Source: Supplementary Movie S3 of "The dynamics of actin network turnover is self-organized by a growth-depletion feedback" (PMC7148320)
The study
The authors rebuild actin networks from purified proteins, without cells, on Ni-NTA agarose beads (about 60 µm across on average). They vary the amount of cofilin, a protein that binds and severs actin filaments, and follow the networks by confocal microscopy.

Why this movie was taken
It belongs to the experiments putting two network types on one bead. The surface carries both formin (mDia1), which nucleates and elongates unbranched filaments, and VCA, which activates the Arp2/3 complex to make branched networks. The mix also contains profilin, capping protein, CAP1 and ATP. Cofilin is raised from 2 to 3 µM; the frames do not mark when. Magenta is Atto 488-labelled actin; green is mCherry-cofilin. Single merged view of one bead. The clock runs from 00:00 to 49:30 (min:s), about 30 s per frame. Scale bar 20 µm.

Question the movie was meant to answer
How do the actin network at the bead surface and the distribution of cofilin behave over time at this raised cofilin concentration?

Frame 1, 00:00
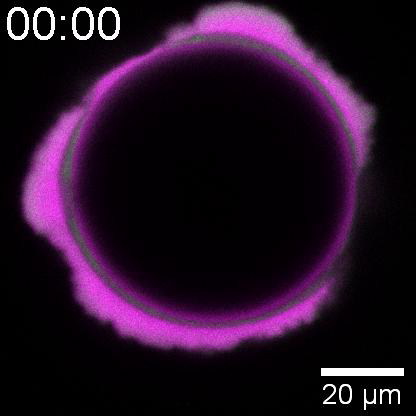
Purified proteins here are rebuilding the assembly and turnover of a cell's actin cortex on a porous agarose bead. Surface-bound mDia1 elongates unbranched filaments from profilin-actin, while VCA activates Arp2/3 to branch new filaments off existing ones, and capping protein keeps those branches short. In such systems new subunits join at the surface and push older network outward, so distance from the bead roughly reports filament age. Subunits hydrolyse ATP and release phosphate as they age, and cofilin prefers the resulting ADP-actin, which it binds cooperatively and severs. CAP1 helps recycle the released subunits. The authors' supplement says VCA and Arp2/3 can build a dense surface cortex even in 2 µM cofilin; the experiment asks whether assembly can keep up once cofilin rises to 3 µM.

At the start the bead already carries such a dense but uneven actin network, unlike the smooth diffuse halo on the study's formin-only bead. It reaches roughly 10-12 µm in the thickest lobes, thins to a narrow layer between lobes and is almost absent along one flank, so the balance of assembly and loss probably differs around the surface. Cofilin is relatively stronger at the outer margins of the thickest lobes, as expected for older filaments.

Two thin layers lie beneath this network. Actin forms its own rim at the bead surface, with little cofilin and a tail reaching several micrometres inward, probably monomers or filaments in the agarose pores. About 1-1.5 µm outside the rim sits a thin band with less actin and relatively more cofilin; its origin is unclear.

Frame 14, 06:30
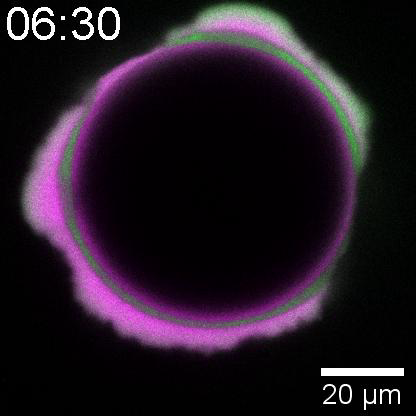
Cofilin is now loading onto the existing network, and the leading flank is already losing actin signal. Cofilin rises from the first minutes and speeds up after about 03:00. By 06:30 it has gained roughly 60-70% on the upper and right flanks, against about 40% on the opposite flank. Actin signal in the network falls by about 17% at the top and 30% on the upper right, but by only 3-5% opposite. Filament loss has probably begun there, although energy transfer from labelled actin to bound mCherry-cofilin could account for part of it. Cofilin in solution also rises first beside the leading flank, so the extra cofilin has probably been added and is arriving from that side; locally older filaments could also contribute.

Cofilin enriches at both the outer margin and the surface band, leaving a more actin-rich layer between. It therefore seems to pass through the porous mesh and bind selectively. The outer margin fits ageing, but the surface band does not fit a simple outward age gradient; it may hold long-lived or formin-built filaments.

The network's outline is largely unchanged, with less than 1 µm of trimming on the leading flank and at the lower-right end. Early loss therefore thins the mesh more than it erodes its edge.

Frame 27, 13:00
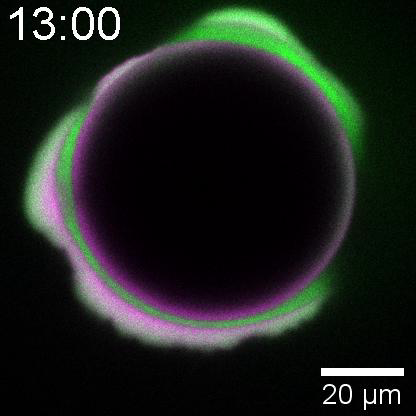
Disassembly begins on the leading flank while cofilin loading spreads around the bead. At the right end, cofilin peaks at about 08:00-09:00, and on the upper right by about 10:00; then it declines. Actin signal on the upper right halves by about 09:30 and falls below a quarter of its starting level by 13:00. The top lags by about 3 min: its cofilin levels off near its peak and a little under half of its actin signal remains. Falling cofilin beside rising cofilin in solution points to real loss of filaments at the right end, not only to energy transfer or displacement of signal. The retained outline there is therefore a much sparser mesh.

Along the top, the cofilin-rich surface band thickens and brightens, and its boundary with the older cap moves outward although the cap's outer edge recedes by about 1 µm. New, cofilin-decorated network may be growing at the surface beneath older material, or cofilin may be binding and thinning filaments in place.

The opposite flank follows several minutes later, at both its surface band and outer margin, but keeps an actin-rich middle and more than 80% of its actin signal. Such local differences make uniform bleaching unlikely. Cofilin in solution keeps rising, strongest beside the leading flank, which supports delivery from that side.

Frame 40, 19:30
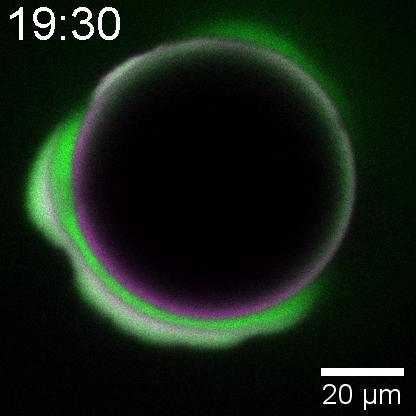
Disassembly, which began at the right end, now sweeps across the whole first flank. The top dims steeply from about 14:00, the older actin-rich cap blends into the cofilin-rich layer by about 16:00, and by 19:30 only a faint, diffuse haze remains. Cofilin falls along with actin here although it stays abundant in solution, so its binding sites, the filaments, are probably being lost. Fading through the whole thickness suggests severing and fragment loss throughout the mesh, more than erosion from the outer edge; in single-filament work CAP and cofilin also strip decorated filaments quickly from their pointed ends (PMC6876572). The actin rim on the bead persists but has lost about a third of its signal, while cofilin in the rim has more than doubled and cofilin rises in the pores beneath it. The rim is therefore loaded with cofilin yet outlasts the thick network.

The opposite flank repeats the earlier loading stage. Its surface band thickens and brightens, squeezing the actin-rich middle to a thinner seam, and its actin signal has now fallen by about 40%, so thinning accompanies loading here too. Its outer edge does not advance, which favours cofilin converting network in place over new growth, unless outer loss balances it. The lower-right end is well ahead of the rest: its cofilin peaked near 14:00 and most of its actin is gone. The delay around the bead supports local cofilin arrival setting the timing.

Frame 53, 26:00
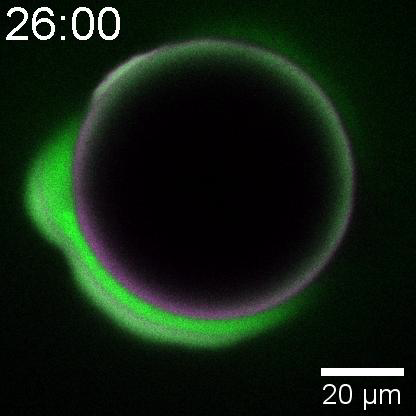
Network loss is now spreading through the late-loading flank, even where cofilin still looks dense. On this flank total cofilin is nearly steady while actin signal falls by about a further third. Cofilin binding has almost stopped rising, so extra energy transfer alone is unlikely to explain the drop; filaments are probably leaving while those that remain carry more cofilin. The cofilin-dominated inner layer widens steadily by roughly 1-1.5 µm and the thin actin-rich seam moves outward. The outer edge of the remaining thick lobes barely moves, so cofilin is probably decorating existing filaments in place; new surface growth balanced by outer loss remains possible.

Disassembly is most advanced where this network tapers. The lower-right end fades to a haze, and the upper shoulder of the side lobe dims in both actin and cofilin and loses its sharp edge. Loss thus approaches the middle of the late flank from both ends. On the first flank the residual haze nearly disappears, so assembly is not rebuilding a visible thick network there.

Beneath the surface, cofilin keeps rising in the pores all around the bead, highest under the first flank, while actin signal there stays nearly level. Cofilin may be binding filaments or ADP-actin held in the agarose. A thin actin rim still persists, perhaps short filaments or monomers held by mDia1 and VCA.

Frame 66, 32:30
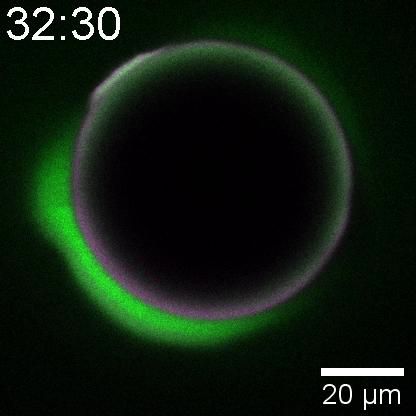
The late-loading flank now loses cofilin as well as actin, repeating the later stage seen earlier on the first flank. The actin-rich seam between its inner and outer layers blurs and is essentially gone by about 30:30, leaving a cofilin-dominated network with only a faint, more actin-rich outer fringe. The first flank's layers also merged just before its network was lost.

The side lobe goes first: it dims through its full thickness, starting from its upper shoulder, and its softened edge retreats by roughly 1-2 µm. Its cofilin falls by nearly a third and its actin signal by more than half, so decorated filaments are probably being severed and fragments released throughout the mesh. The neighbouring crescent keeps most of its cofilin, down only about 10%, but its actin signal falls by almost half. It is therefore thinning too, and its cofilin-rich appearance overstates how much actin is left. Its outer edge does not advance, and its lower-right end keeps fading and shortening.

In the pores beneath this flank actin signal holds steady as cofilin continues to rise, so the loss is confined mainly to the network outside the bead and is not a general fading of the actin label. The first flank shows no thick regrowth despite its persistent actin rim, so assembly there still does not outpace loss.

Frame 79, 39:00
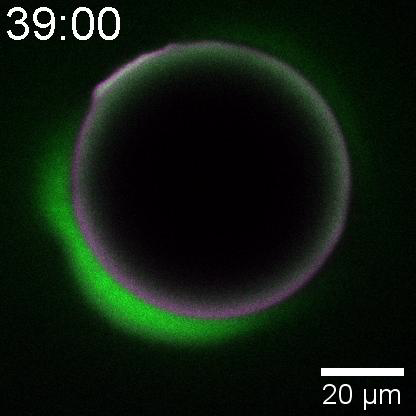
The late-loading flank is now losing network gradually rather than collapsing. The lobe dims steadily through its thickness and its diffuse edge draws in by another micrometre or so. The crescent's outer edge barely moves, and its cofilin weakens only modestly, mostly toward its lower-right end, as its last actin-rich fringe merges into one cofilin-dominated layer. Its actin signal is by now only about a sixth of the starting level, so the crescent is seen mainly through its cofilin. This fits severing and fragment release thinning the mesh from within while surviving connections hold its outline; slow replenishment from the surface could also help.

The bead's actin rim persists and stands out more sharply, because the network outside it has faded while the rim itself holds nearly steady. Near the upper left, a thin actin-rich patch that has been present since the start, and had dimmed, brightens again by roughly 10-20%, and its edge spreads toward the top. Cofilin there does not rise with it. This may be fresh assembly on the VCA- and mDia1-coated surface, though fragments settling there or local reshaping of the layer are possible. It remains far thinner than the original lobes.

In the pores, the cofilin-to-actin ratio becomes more even around the bead, perhaps as cofilin equilibrates and its early directional gradient fades.

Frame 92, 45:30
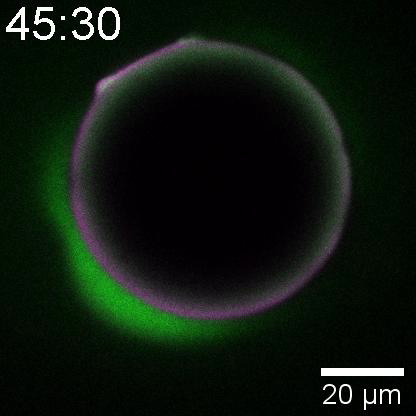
The network on the late-loading flank is still thinning slowly, with no sign that assembly is recovering. The side lobe loses about another third of its cofilin. The crescent loses roughly 15-20% through its depth and shortens at its lower-right end, while the outer edge of its middle barely moves. A sparser mesh held together by surviving connections fits this, with cofilin leaving as its binding sites are lost. Slow bleaching of mCherry could add to the fading, but cofilin in the pores falls by less than a tenth, and bleaching would not by itself make the lobe go first. The faint haze on the first flank also weakens.

The actin rim stands out more clearly, mainly because nearby cofilin is falling; its own signal does not increase. It remains only a thin layer, so actin held or assembled at the surface is not building outward into thick network.

The actin-rich patch near the upper left now weakens my earlier reading of fresh assembly: its edge extends roughly 4-5 µm toward the top, but it thins and dims, leaving a flat facet with raised corners. Deformation or slow rotation of the bead could explain it.

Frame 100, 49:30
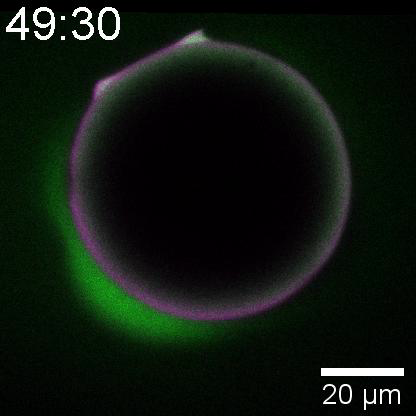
The remaining network keeps losing ground slowly, and assembly has not recovered by the end. The side lobe fades to a faint haze and the crescent's cofilin signal weakens a little more, while its outer edge stays nearly fixed. The crescent's actin signal is down to about a tenth of its starting level although it still carries nearly twice its starting cofilin signal. This fits a sparse, heavily decorated mesh that cofilin leaves as its filaments are lost, though energy transfer could make the remaining actin look scarcer than it is. The actin rim persists without building outward.

The clearest change is at the top end of the facet. The corner grows into a point nearly 3 µm above the bead and shifts about 2 µm along it, with most of the rise between about 45:30 and 47:30. Both corners carry actin and cofilin together. The facet's middle lies close to the bead's original curve, so material filling wedges beside a flat contact now seems likelier than the bead deformation I suggested. The bead also drifts over the last four frames, which the re-aligned image border reveals, but most of the point formed before that. What presses or grows there is unclear.

Overall, after the cofilin rise, thick network loads with cofilin and loses actin, flank by flank. Only a thinning, cofilin-rich crescent and a thin actin-rich rim remain, so turnover is not balanced here.

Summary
Purified mDia1 and Arp2/3 (activated by VCA) build actin filaments at the bead surface, while cofilin binds ageing filaments and severs them. At 00:00 the bead carries an uneven network, up to about 10-12 µm thick, with relatively little cofilin, over a thin actin rim at the surface. Cofilin binding climbs from the first minutes and faster after about 03:00, first on the upper-right flank, at both the outer margin and the surface band. Actin signal falls as cofilin loads: it halves by about 09:30 on the upper right and 12:30 at the top, and by 19:30 only a haze remains there. The late flank repeats the sequence: its actin halves at about 20:30-22:30 although its cofilin stays high, its actin-rich seam disappears by about 30:30, and the side lobe then fades. Its crescent survives at 49:30 mainly as cofilin signal, with about a tenth of its starting actin signal, beside a thin actin-rich rim. Cofilin probably leaves as severing removes its binding sites, while surface assembly fails to rebuild thick network.

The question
After the apparent cofilin rise, the network loads with cofilin and loses actin signal in overlapping stages, flank by flank. Its outline outlasts much of its actin, so the mesh thins from within before it disappears. Cofilin goes from relative enrichment at the outer margin and surface band to filling the network's depth, then declines: from about 10:00-14:00 on the first flank and after about 26:00 on most of the late one. The bead keeps a thin actin-rich rim and a fading crescent, with no thick regrowth. This agrees with the authors' supplement, which says the dense network forms in 2 µM cofilin but is disassembled at 3 µM.

The movie answers the descriptive question clearly for this bead. It answers only partly why: the addition time is unmarked, no unchanged-cofilin control is shown, and signal alone cannot separate reduced assembly from faster severing, or exclude energy transfer from labelled actin to cofilin during loading. Uniform bleaching is unlikely, because actin in the pores and rim beneath the late flank fades far less than the network.

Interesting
1. Network actin halves about 10 minutes later on the late flank, and the loss moves in from both of that flank's ends. Cofilin should diffuse across one bead in under a few minutes, yet signal in solution peaks near 15:00 beside the first flank and keeps rising beyond the late flank until about 36:00-40:00. Slow supply plus uptake by the network could explain this; in another reconstituted network, binding lowered free cofilin nearby by up to half (PMC6417862). Filament age may also set the order. Moderately sure. Test: premix cofilin uniformly, or reverse the side of addition.

2. A sharply bounded, cofilin-rich layer starts just outside the surface rim, near where the youngest filaments are expected, and widens while the outer edge stays put. It could be cofilin spreading through existing filaments, formin-built filaments, or new growth balanced by outer loss. The pattern is certain, the cause is not. Test: add differently labelled actin with the cofilin, and compare mDia1-only and VCA-only beads.

3. The surface rim outlasts the thick network although its cofilin signal rises two- to threefold before declining. It keeps more than half of its actin signal on the first flank and about 85% on the late one. It may be monomers bound to VCA, filaments sheltered in the agarose, or filaments renewed as fast as they are cut. Persistence is clear; identity is uncertain. Test: photobleach the rim, stain with phalloidin, or add latrunculin.

